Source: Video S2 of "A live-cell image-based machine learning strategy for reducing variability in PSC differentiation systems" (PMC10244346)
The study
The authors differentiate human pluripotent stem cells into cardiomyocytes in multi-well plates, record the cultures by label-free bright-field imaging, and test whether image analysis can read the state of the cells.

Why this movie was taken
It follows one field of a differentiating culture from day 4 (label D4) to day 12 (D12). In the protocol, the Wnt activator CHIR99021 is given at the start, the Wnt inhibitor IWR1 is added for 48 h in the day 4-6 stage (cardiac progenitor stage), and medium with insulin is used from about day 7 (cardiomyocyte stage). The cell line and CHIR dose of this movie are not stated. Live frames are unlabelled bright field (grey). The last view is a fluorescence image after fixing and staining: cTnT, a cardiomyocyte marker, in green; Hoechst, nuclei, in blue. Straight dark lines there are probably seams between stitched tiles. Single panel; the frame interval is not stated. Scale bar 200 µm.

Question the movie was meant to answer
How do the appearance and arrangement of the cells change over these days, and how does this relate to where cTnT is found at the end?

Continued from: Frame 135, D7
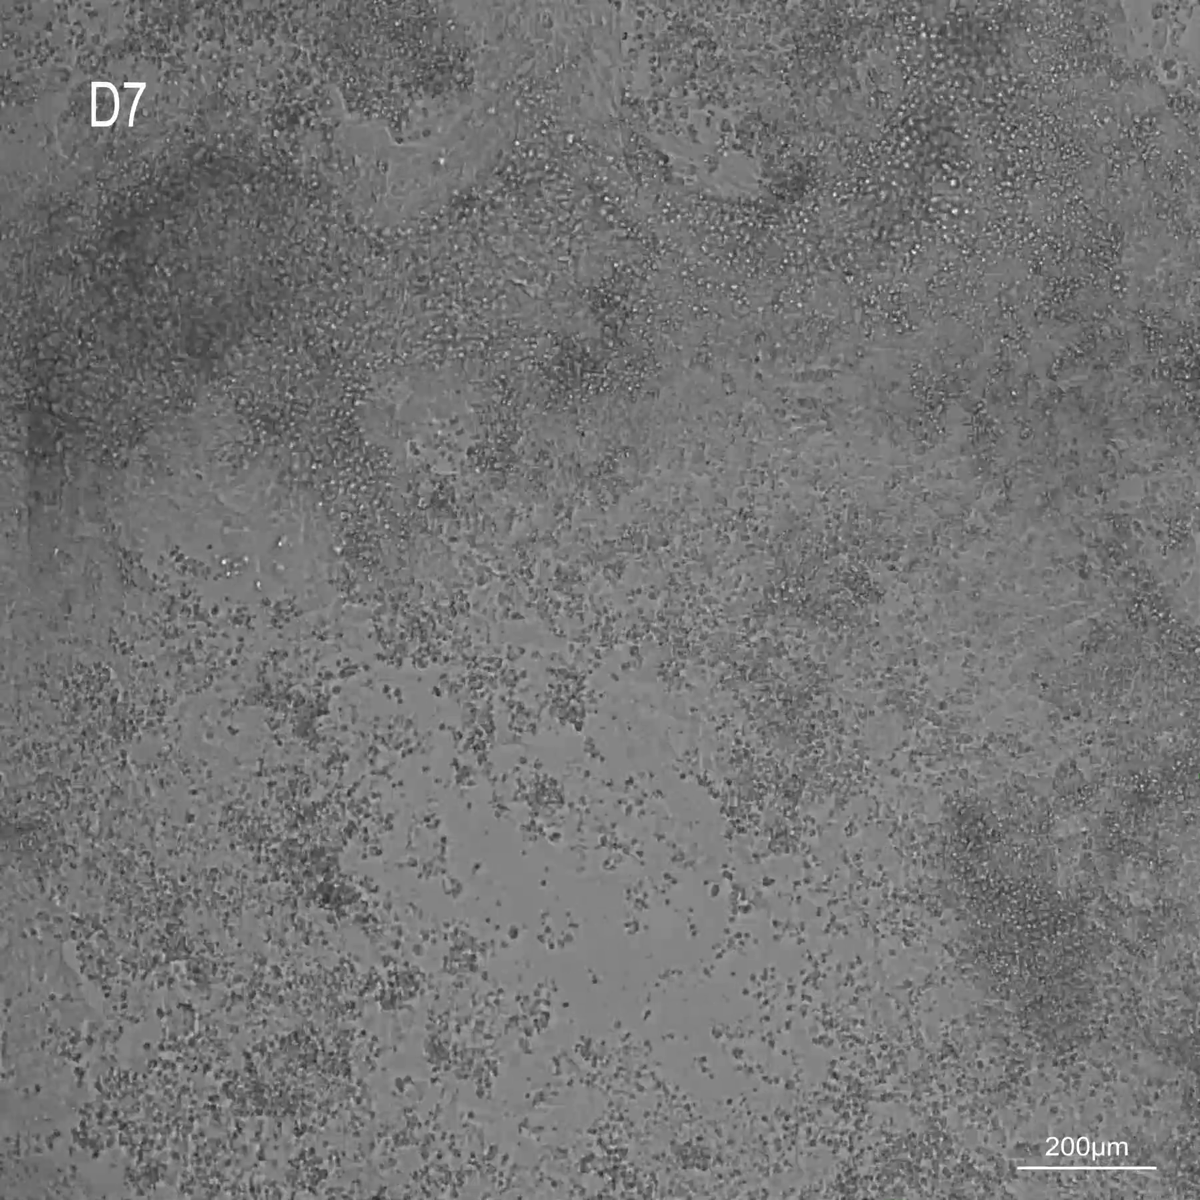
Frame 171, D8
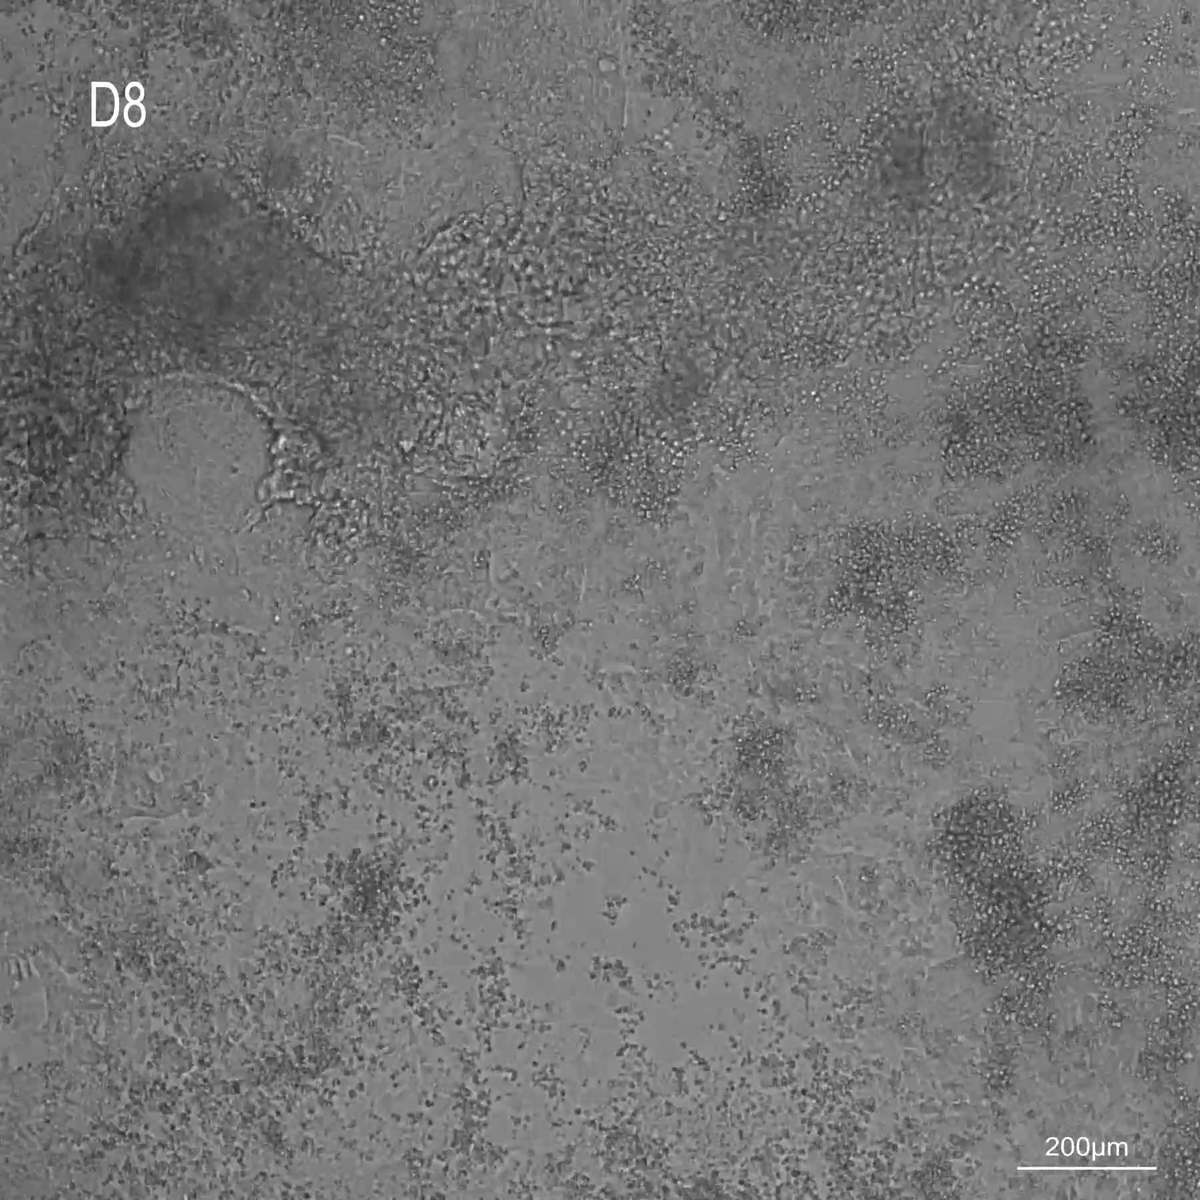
The attached layer is pulling together into thicker tissue with firm edges, a gradual change through late day 7 and day 8. In the upper left, the dense area draws into a dark, blurred mound, as expected of multilayered tissue rising out of focus. Beside it, the finely packed band coarsens into a network of bright and dark ridges that covers the old patch nearer the centre. Actomyosin tension and stronger cell-cell adhesion probably drive this; differentiating cardiomyocytes could contribute, but nothing here marks them.

At the left margin, streaked cells first cover the upper part of the old patch. Around the switch to day 8 a new round opening then forms there, just below the mound, and widens from under 0.1 mm to about 0.2 mm. Its upper rim turns sharp and refractile. Thin strands of cells span its lower edge until, late in the interval, they disappear in one step and the opening joins the smooth ground below, leaving an arch. Cells pulled back until a stretched bridge gave way is the simplest reading, so a tension-driven gap is more likely than a draining blister.

Loose bodies thin out over the centre, exposing flat, elongated cells. Clumps persist across the switch to day 8, so nothing stirred them this time. The lower-right dense area shares the speckled texture of these clumps, so its earlier reading as compacting progenitors is less secure.

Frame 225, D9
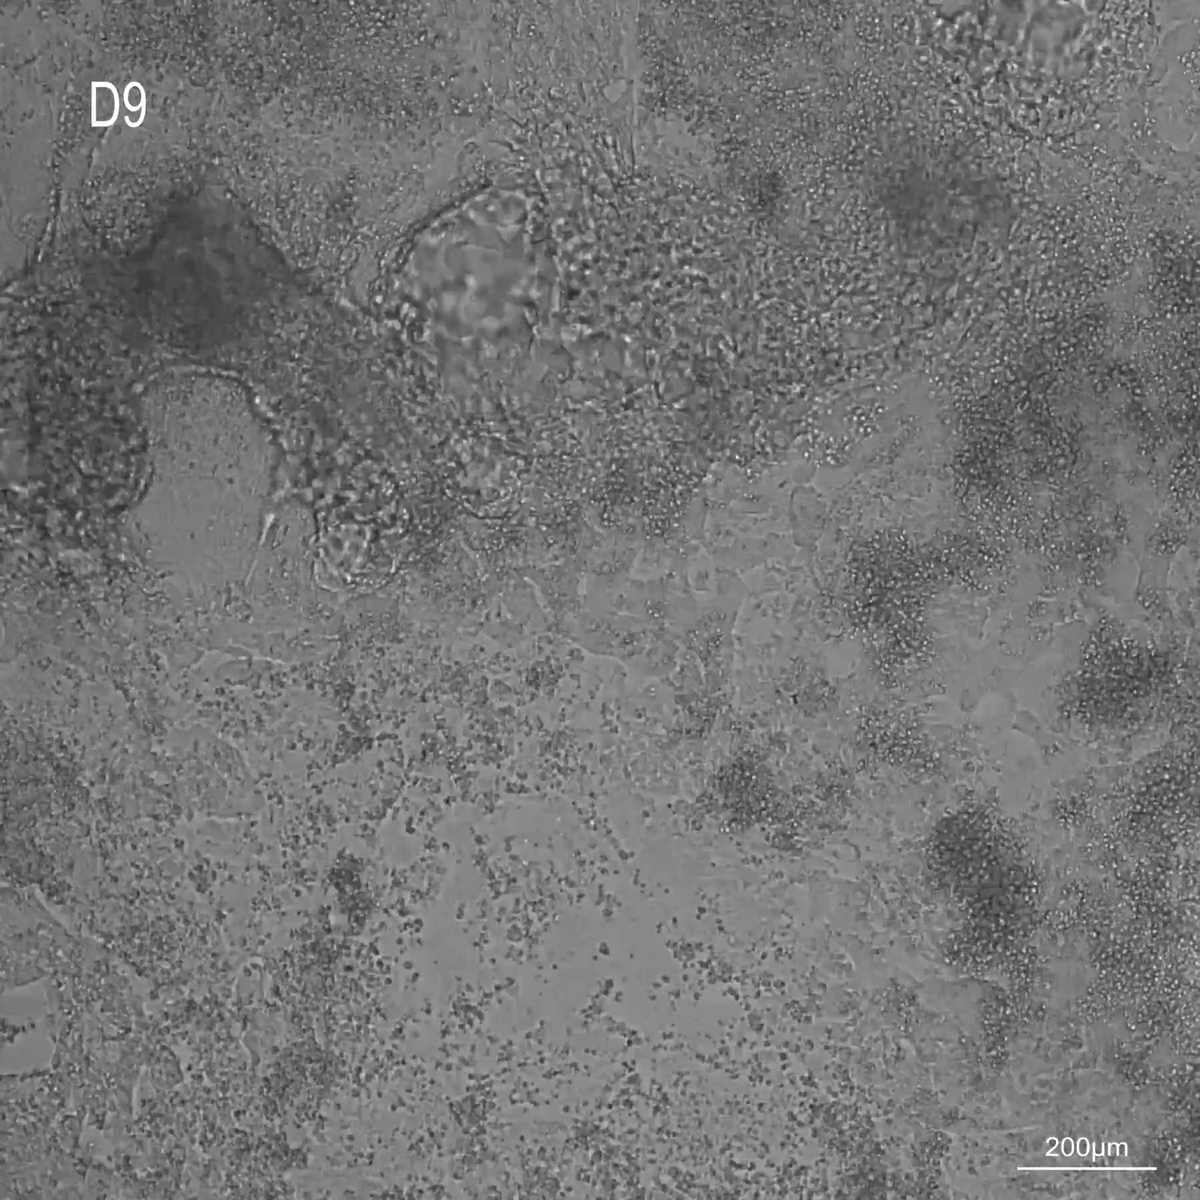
The attached tissue keeps drawing together and is now raising rounded swellings, gradually and with no jump at the switch to day 9. Near the centre, the upper part of the ridged network gains a firm, curved edge during day 8, then its granular interior turns into a broad, blurred, translucent area. From early day 9, fainter smooth compartments also lie along its lower right side. A coarse area emerges at the top right, and a smaller swelling caps the tissue beside the left-margin patch. These could be multilayered tissue bulging upward or fluid-filled domes under a cell layer; bright field cannot separate them.

The upper-left mound becomes narrower and darker, and its edges run as taut lines into neighbouring tissue. The opening below it narrows slightly and lengthens, while a thin strand stretches from its right rim toward the substrate. This again favours actomyosin tension across a gap over a blister.

Large, flat cells stand out more clearly below the network, probably a non-muscle population, though this is a guess. Loose clumps mostly hold their places, so debris was not stirred. Cardiomyocyte identity remains untested.

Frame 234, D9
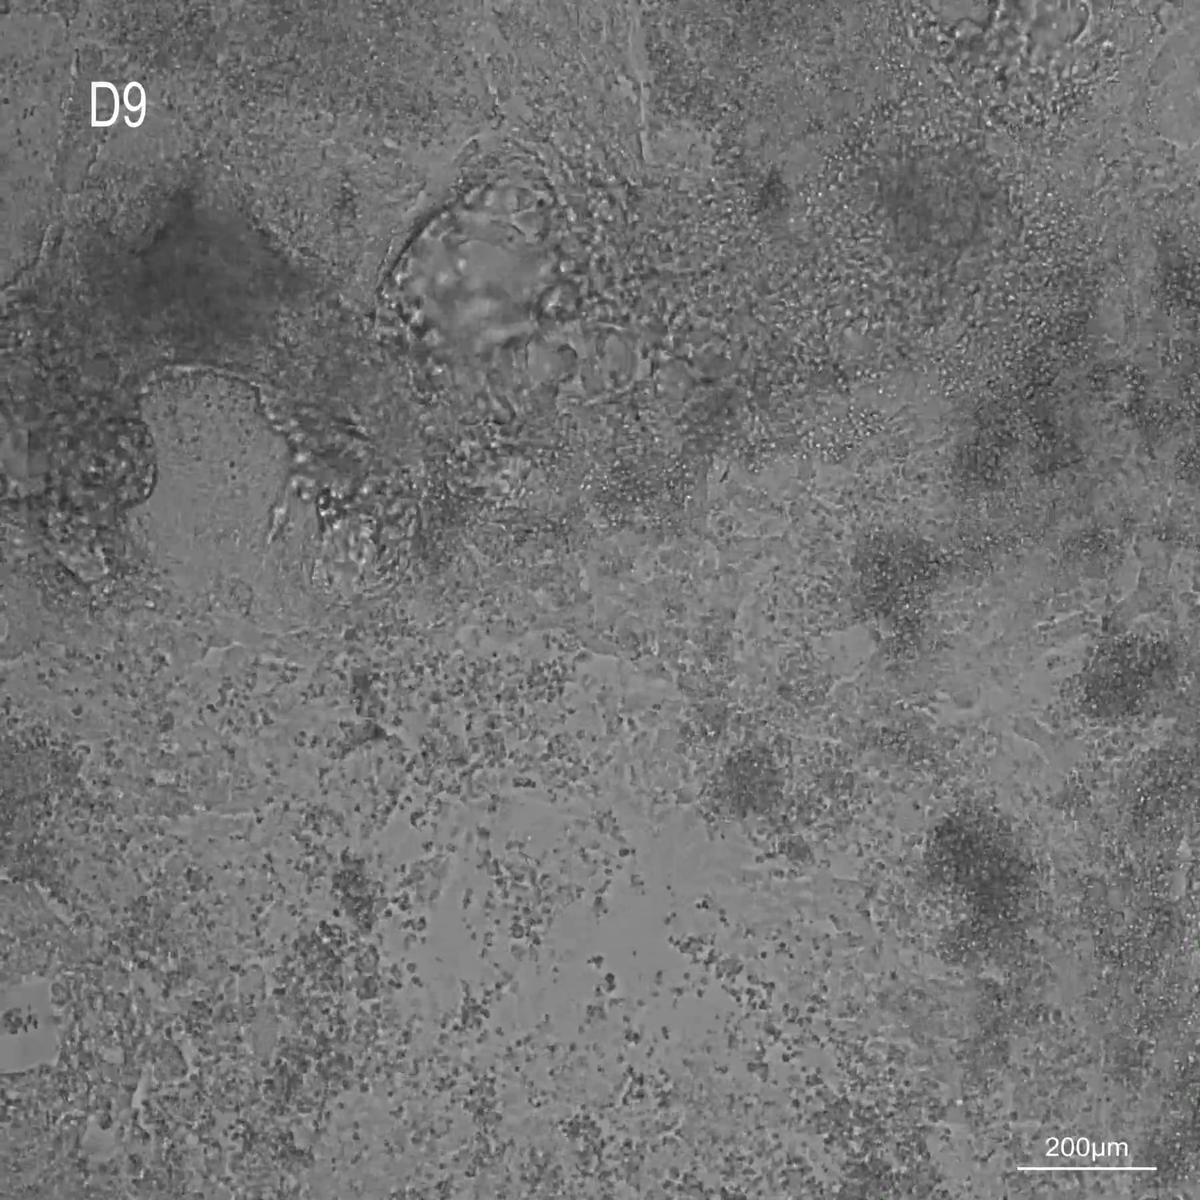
The central swelling becomes rounder and its smooth interior widens slightly through day 9. The smaller compartments along its lower right side, faint earlier, gain clear curved borders and now stand as a row. Several smooth compartments side by side shift the balance toward fluid-filled domes or cysts. In other epithelia, cells pump ions across the layer and water follows, lifting it from beneath. Thick tissue bulging out of focus remains possible, and neither reading identifies cardiomyocytes.

Tension still appears to shape the sheet around the left-margin patch. Its arched rim holds, the patch stays open, and a forked strand still hangs from its right edge. Beside it, the small swelling keeps its rounded outline and a translucent pocket at its tip, only less sharply at the end, which may be focus. The upper-left mound keeps its place; its softer edges may also be mostly focus.

Loose clumps largely hold their positions, so debris was not strongly stirred. No muscle-like bundles can be recognised.

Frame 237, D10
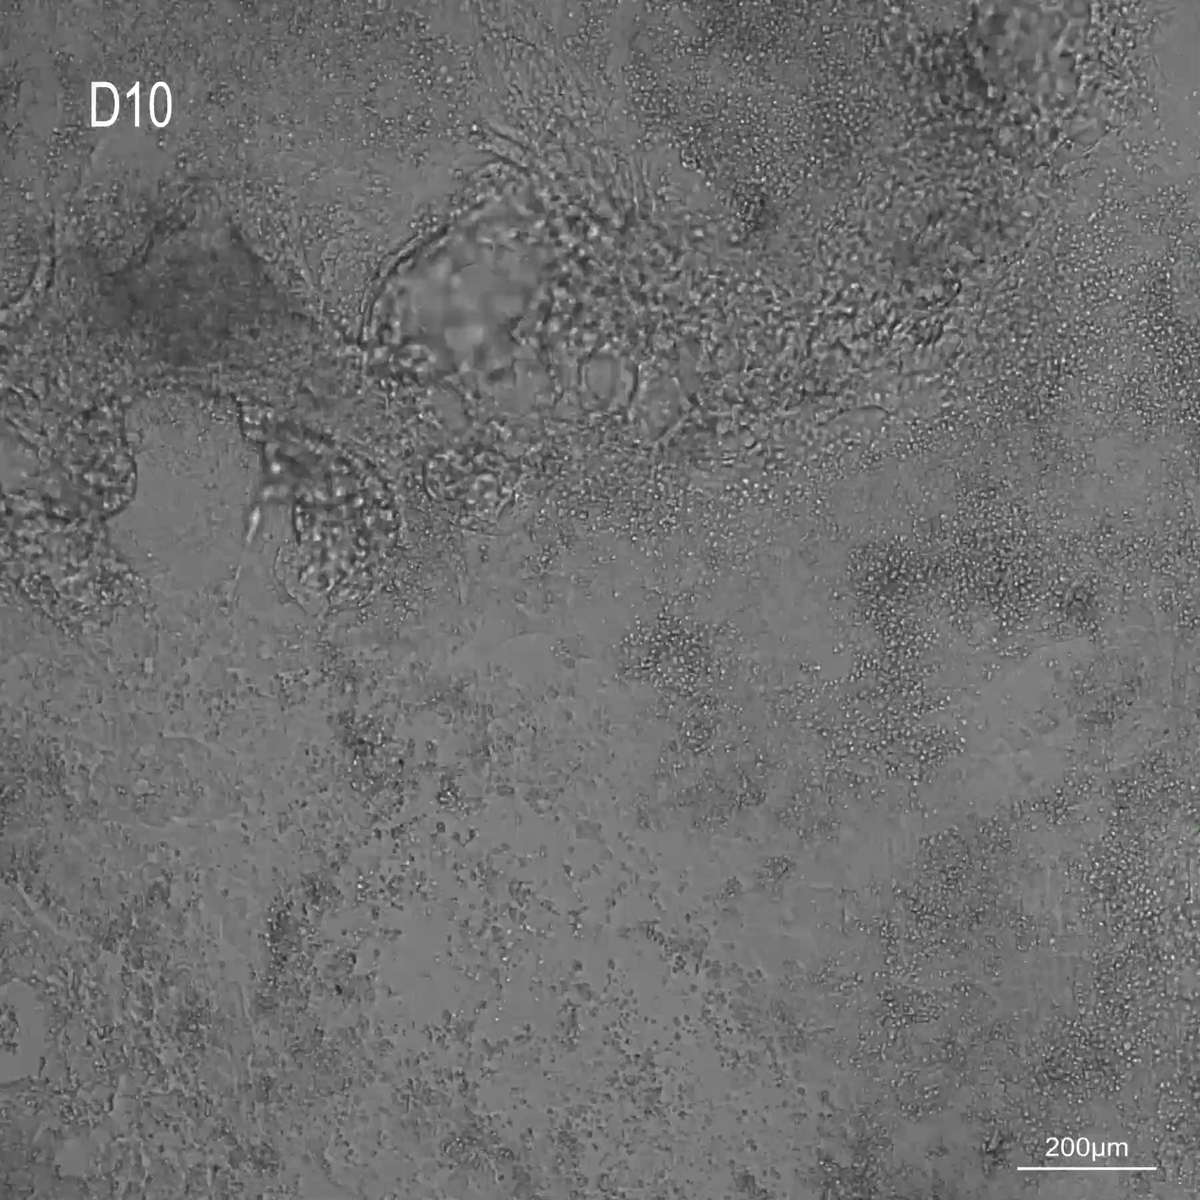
At the switch to day 10 the loose bodies are partly redistributed in one step while the attached tissue keeps its arrangement. The compact dark clumps on the right give way to broad, grainy patches, and fewer distinct bodies lie over the lower left. The attached structures shift together by about 35 µm, so the plate was probably moved. As at days 6 and 7, a medium change most likely stirred and partly removed loose, probably dead cells, though some of the old clump pattern survives this time. The lower-right dense area breaks up too, so the day 7 suggestion that it was compacting progenitors was probably wrong.

The mound, central dome with its small compartments, arched rim and strand all survive, as expected of structures anchored by cell adhesion. The coarse network now reads as a continuous arc from the dome to the top right. The dome's interior looks larger and smoother, and the swelling beside the patch rounder. Changed focus and cleared debris probably explain much of this, rather than sudden growth. Whether this arc is heart muscle remains for cTnT to show.

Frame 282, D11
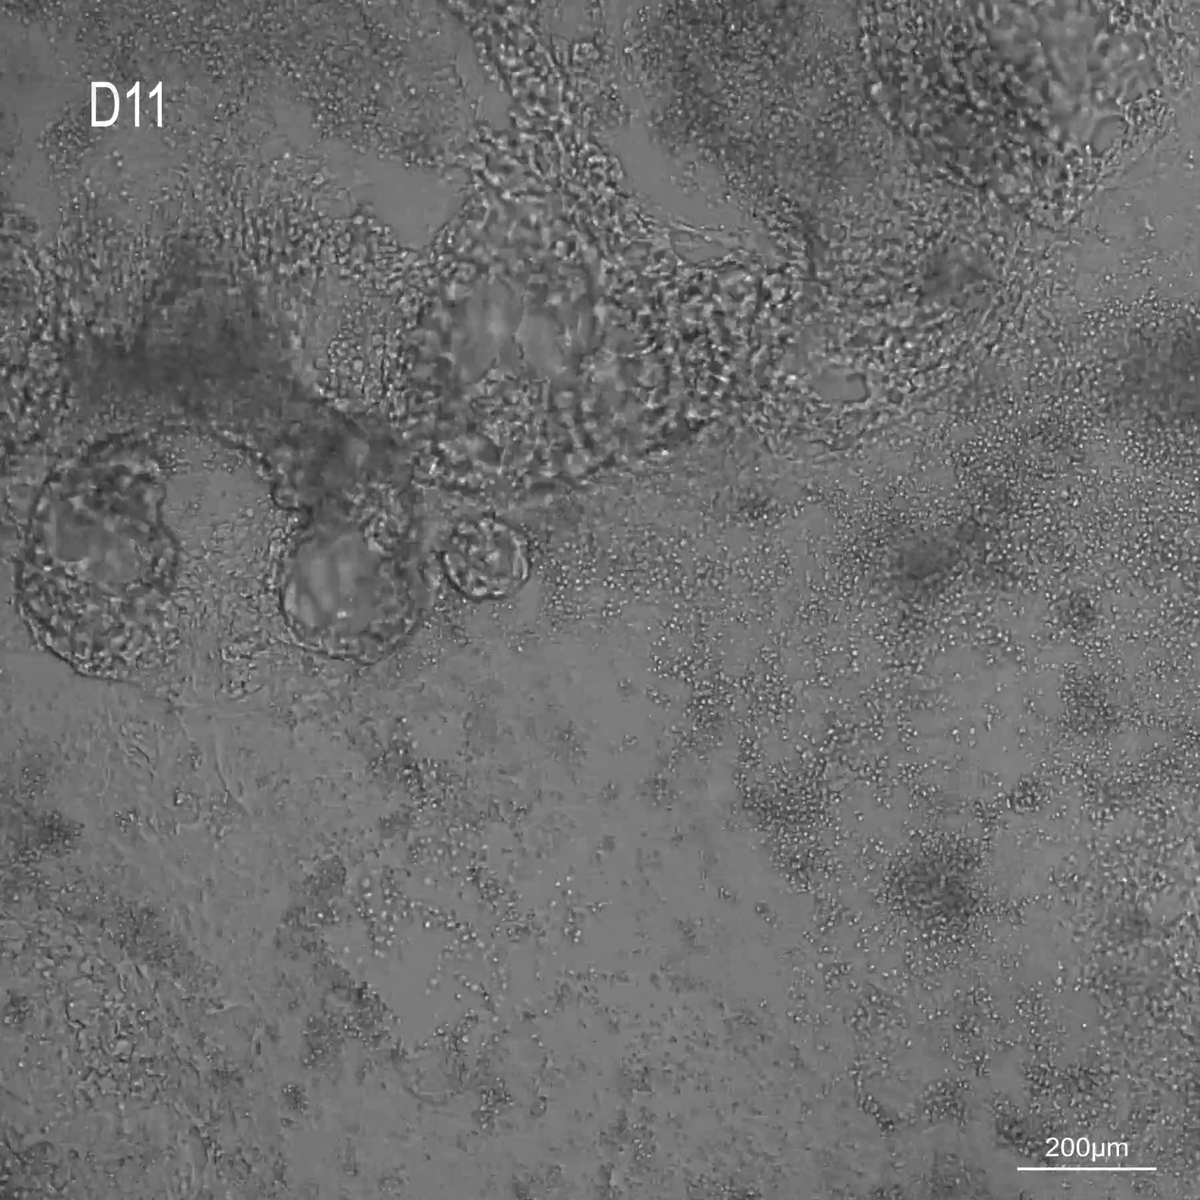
The attached tissue is condensing into cords and rounded lobes, gradually through day 10 with no jump at day 11. The masses flanking the left-margin patch draw into firm-edged, bulging bodies, and the right one narrows to a neck below a darkening, probably thickening bridge to the mound. The mound itself travels about 0.1 mm toward these lobes. A loose cluster beside the right lobe rounds into a small, sharply bordered body. Tissue from the central dome also becomes a thick cord on the side away from the lobes as smooth ground opens on both sides, and the top-right mass gets denser. Actomyosin tension and cell-cell cohesion, overcoming adhesion to the substrate, probably drive this, in muscle or non-muscle cells alike.

The dome's smooth centre is largest early in day 10, then roughly halves, splits into pockets and becomes more granular, and its small compartments disappear. Meanwhile both lobes gain translucent centres, the right one a large, round, smooth one. Cavities may therefore drain in one place as they fill in another, which fits fluid under tension better than lasting cysts, though thick tissue and focus could mimic them.

The patch's strand disappears in one step at the start, perhaps by snapping or retracting. Fine streaks then cover the patch floor, probably spreading cells, though focus may help reveal them. cTnT is still untested.

